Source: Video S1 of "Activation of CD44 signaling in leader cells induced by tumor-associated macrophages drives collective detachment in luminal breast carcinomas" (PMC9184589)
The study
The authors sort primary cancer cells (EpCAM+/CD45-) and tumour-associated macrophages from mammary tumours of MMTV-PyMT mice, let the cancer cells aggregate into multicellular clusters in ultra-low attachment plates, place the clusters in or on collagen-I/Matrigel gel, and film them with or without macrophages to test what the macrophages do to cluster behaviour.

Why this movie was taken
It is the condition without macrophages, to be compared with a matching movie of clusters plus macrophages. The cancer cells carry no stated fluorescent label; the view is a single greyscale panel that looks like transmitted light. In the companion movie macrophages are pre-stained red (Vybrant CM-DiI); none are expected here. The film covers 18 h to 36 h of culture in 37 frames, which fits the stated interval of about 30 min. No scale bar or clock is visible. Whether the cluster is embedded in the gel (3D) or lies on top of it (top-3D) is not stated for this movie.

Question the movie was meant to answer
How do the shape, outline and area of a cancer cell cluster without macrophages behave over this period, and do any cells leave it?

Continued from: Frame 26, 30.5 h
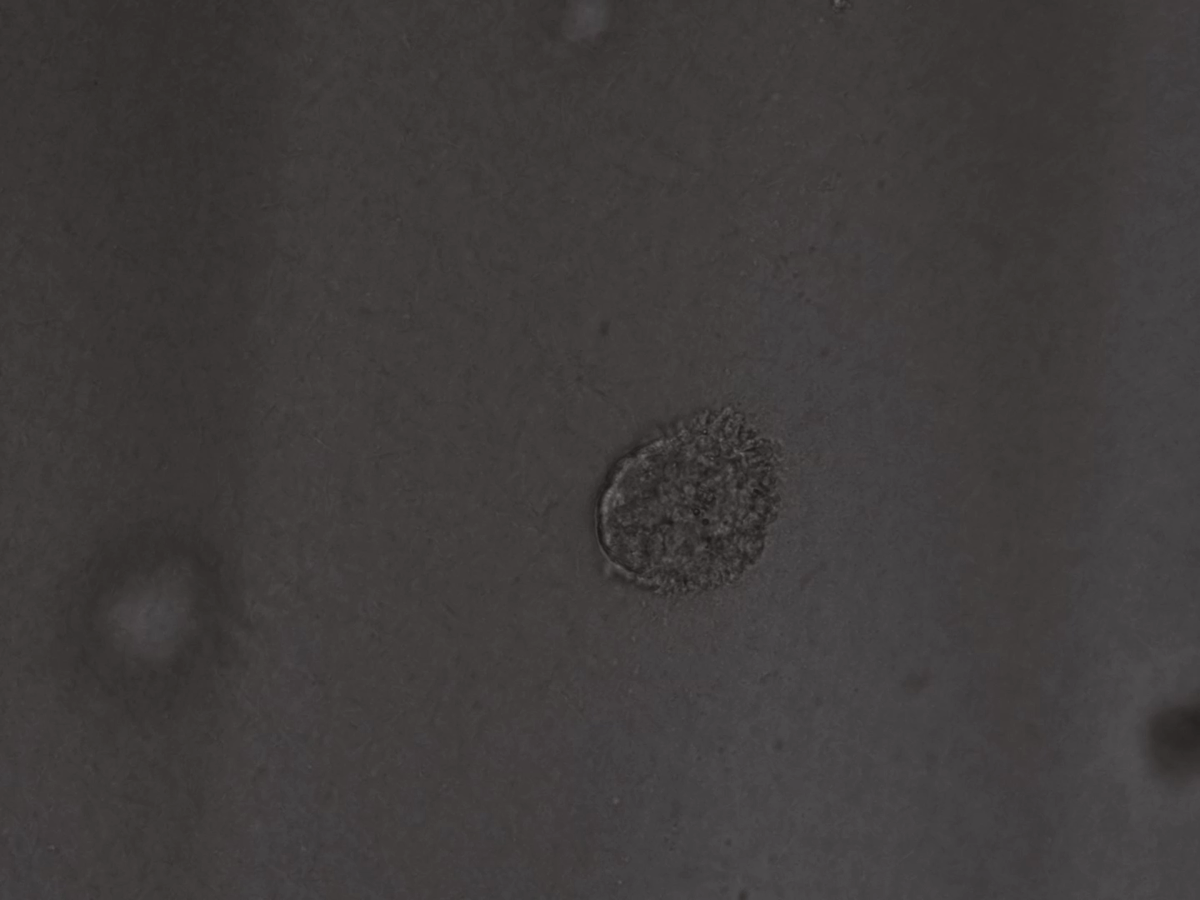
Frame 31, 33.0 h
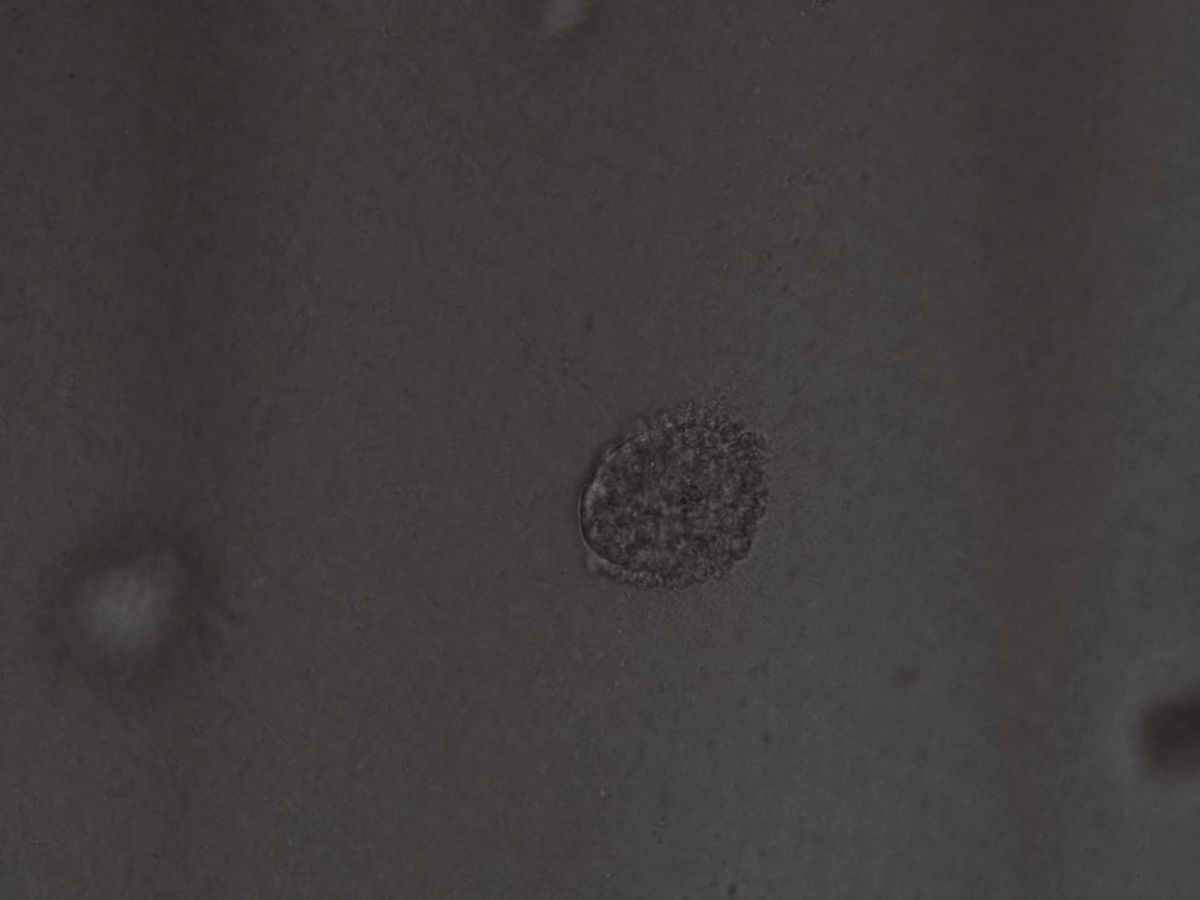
The border cells keep a rough edge through these two and a half hours, but their outward alignment weakens rather than growing into invasion. The ridges at the end of the granular flank fade gradually from about 31 h into a band of short, rounded grains, with some alignment left at 33 h. Border cells may be withdrawing protrusions that failed to gain a lasting grip on the matrix, or blebbing instead. Fine texture in the nearby gel also sharpens, so a focus shift could contribute. Either way, my earlier case for stable actin-supported protrusions is weaker.

The granular band now reaches further around both ends of the smooth flank, lying just outside its rim line, so surface activity may be spreading there; the middle of that flank stays sealed. The outline gains about another 3%, much of it around these ends, and becomes slightly rounder. Cohesion and cortical tension still contain the group: without macrophages, no strand forms and no cell is seen leaving.

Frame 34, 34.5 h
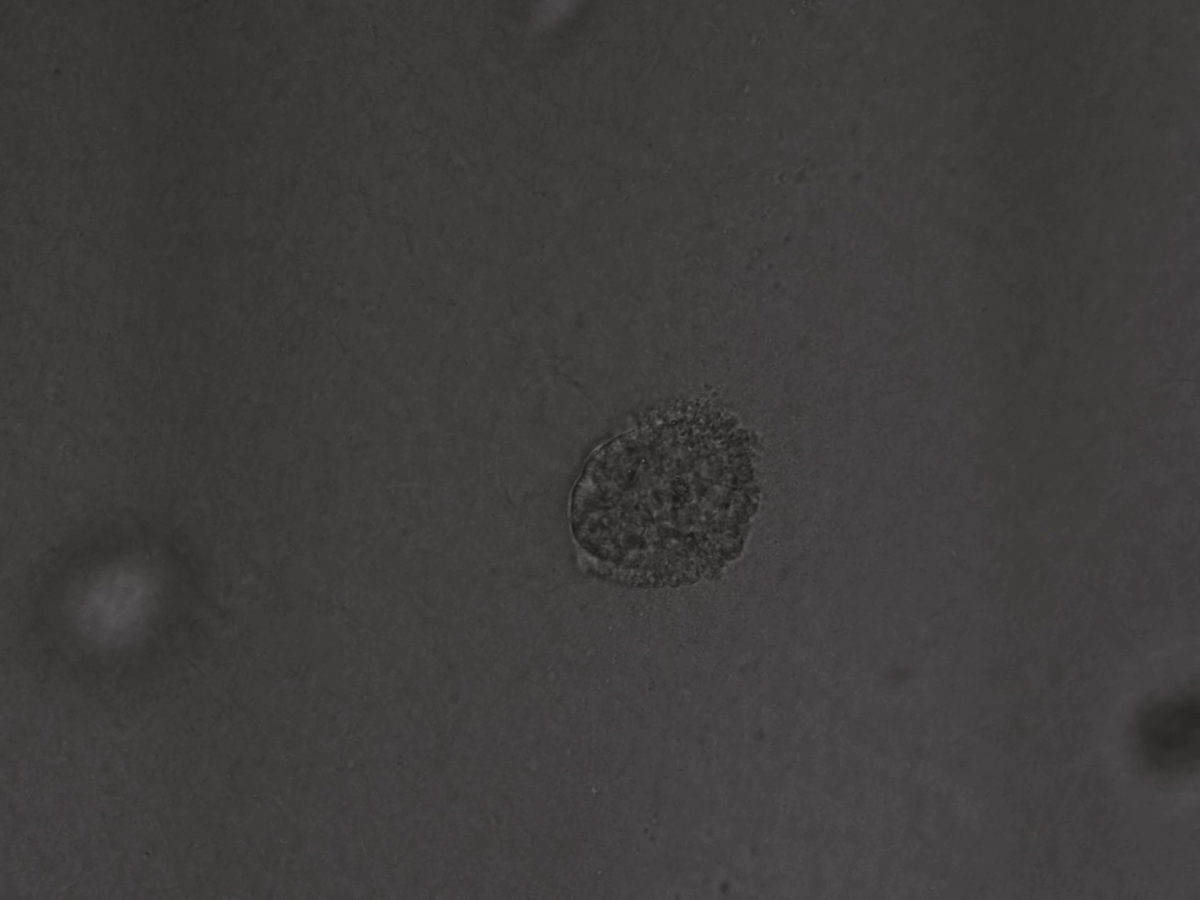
The cluster remains in a cohesive, non-invasive state through this hour and a half. Its drift matches that of the gel, so the group is not migrating on its own, while its outline keeps creeping outward by about 2% in area, close to the limit of tracing. The granular border keeps its short, rounded grains and does not regain the earlier radial ridges, so the cells have probably not resumed stable, matrix-gripping protrusion.

Two small grains stand slightly apart from the border at one end of the granular flank. They look far too small to be whole cells, and they lie where gel drift would have carried the speck and its tiny neighbour seen beside the cluster since 18 h. They are therefore probably gel-anchored particles that the advancing border has reached, not escaping cells. The smooth rim persists, though its contrast weakens as focus shifts, consistent with intact junctions and cortical tension, while the texture inside still changes; local movement or focus could explain that. Without macrophages, surface activity continues but no strand forms and no cell is seen leaving.

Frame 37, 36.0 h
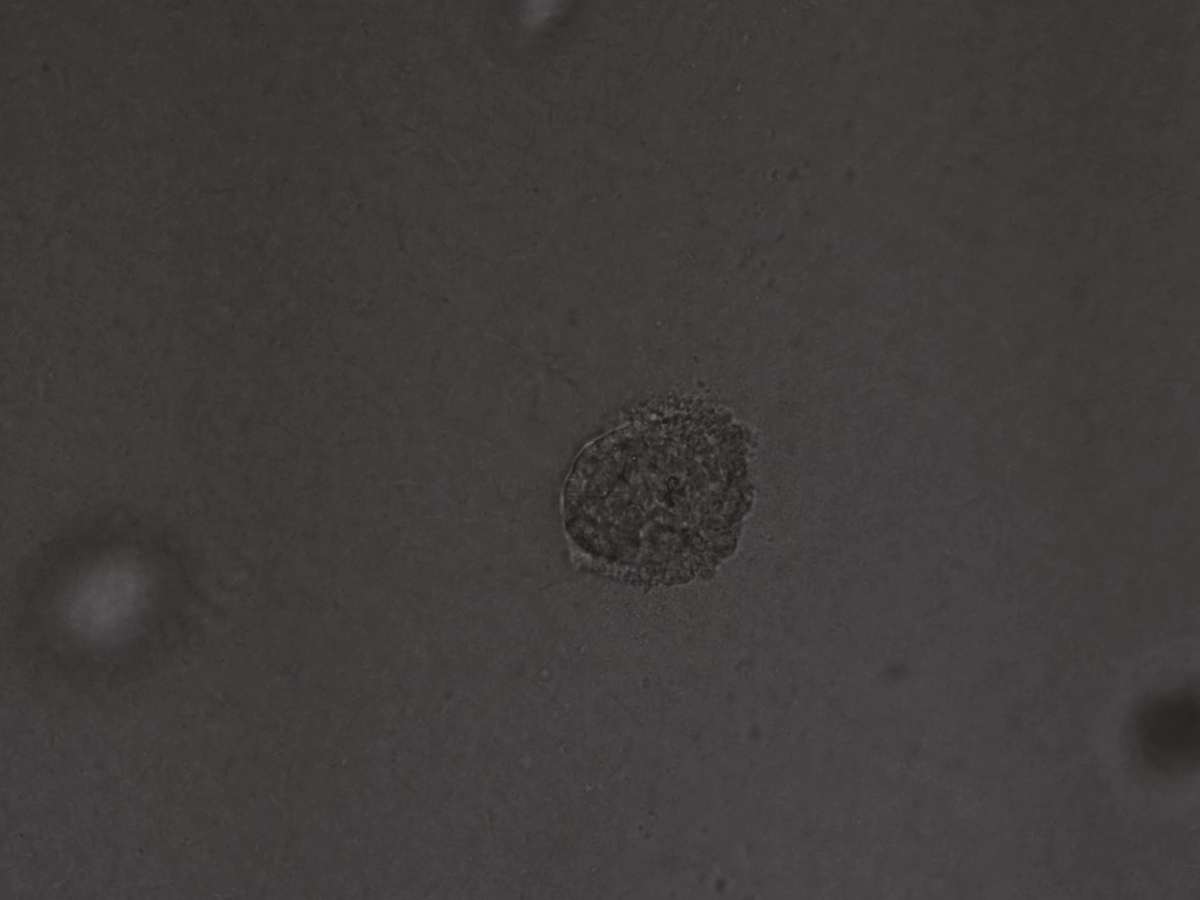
The cluster ends the film as it began, a single cohesive body, but a clearly larger one. It drifts slightly with the gel and gains about another 3% in area over this hour and a half. Part of the granular border becomes more scalloped, with a few broader, rounded lobes, and the last trace of radial alignment is lost. The lobes could be surface cells bulging where cortical tension is lower, but they do not taper or lengthen as matrix-pulling protrusions would. Focus is shifting too, since the smooth rim thins and loses its contrast and the interior darkens, so part of this new texture may be optical. The two small grains outside the border stay in place in the gel. Inside, the elongated dark-rimmed body is still recognisable near the centre, with dark spots beside it.

Over 18 h, border cells roughened, formed a radial fringe for several hours and moved the outline outward, mainly on the granular flank. After allowing for gel stretch, the cluster's projected area is about 40% larger than at 18 h, yet no strand grew and no cell was seen leaving. Without macrophages, this cluster's cohesion probably outweighs its matrix traction; whether macrophages shift that balance needs the companion movie.

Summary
PyMT-driven carcinoma cells form this cluster. In related luminal tumours, E-cadherin junctions and cortical actomyosin hold such groups together, while integrin-based traction on the matrix pulls border cells outward. Throughout the film, cohesion contains the group, yet its outline grows steadily. At 18 h the cells form a compact oval body with one smooth flank, slightly notched, and one granular flank. The notch fades over the first hours. Small ringed bodies inside come together by 26.5 h and separate again by 27 h, showing local transport without fusion. Bumps at the ends of the granular flank turn outward from about 23 h. At one end they become a short radial fringe, probably protrusions, best aligned around 27.5–28 h and fading into rounded grains after about 31 h; a focus change contributes late in the film. By 36 h the granular border is scalloped and extends around the ends of the smooth rim.

The projected area is about 9% larger at 25.5 h, a quarter larger at 30.5 h and roughly 40% larger at 36 h, after allowing for about 5% stretch of the gel. Proliferation, flattening, spreading or fluid uptake could explain this; the movie cannot separate them.

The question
The movie answers partly. Without macrophages, the cluster stays one rounded, cohesive body, enlarges steadily and roughens at its border. It sends out no multicellular strand, and no cell is seen leaving. The study's caption calls this recording collective invasion; what could support that here is the broad outward advance of the granular flank and its passing fringe, not strands. In two of the study's recordings with macrophages, clusters bear thick lobes or tapering spikes, so such processes would have been recognisable, though those are different clusters and perhaps different conditions. In other work, PyMT organoids without macrophages sent keratin-14-led strands into collagen I, whereas purely luminal ones did not, and none protruded in basement-membrane gel [PMC11161601]. Lack of strands here could therefore reflect cell type, matrix or time as much as missing macrophages. The area figure is approximate, because the edge is granular and focus varies. Thin processes or cells out of focus could be missed. One cluster, of unstated placement in or on gel, cannot establish what macrophages change.

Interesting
1. The border has two persistent states, and growth follows them: the granular flank advances by up to about a quarter of the cluster's radius, the smooth flank by roughly 5–15%. Surface cells may differ in tension, matrix contact or polarity, though tilt could contribute. Confidence in the asymmetry is high, in its cause low. Confocal imaging of E-cadherin, phosphorylated myosin, keratin-14 and laminin would test this.

2. The cluster enlarges without dispersing, and its border closes on a speck that lay just outside it at 18 h. The speck moves with the gel and matches one of the outer grains at 36 h, so those grains are probably gel particles the border has reached, not shed cells. Confidence in growth is high. EdU labelling, nuclear counts and 3D volume would separate division, flattening and swelling.

3. The surrounding gel drifts unequally, travelling further on the smooth-rim side than beyond the granular flank, which amounts to a smooth stretch across the field. Once that is removed, gel near the cluster is neither drawn in nor pushed out by more than about 1% of the cluster's width. The cells may be spreading along the gel, or clearing it, rather than pulling or pushing hard on it; small or out-of-plane displacements would be missed. Confidence is moderate for the stretch, low for its cause. Embedded beads and a cell-free gel would test it.

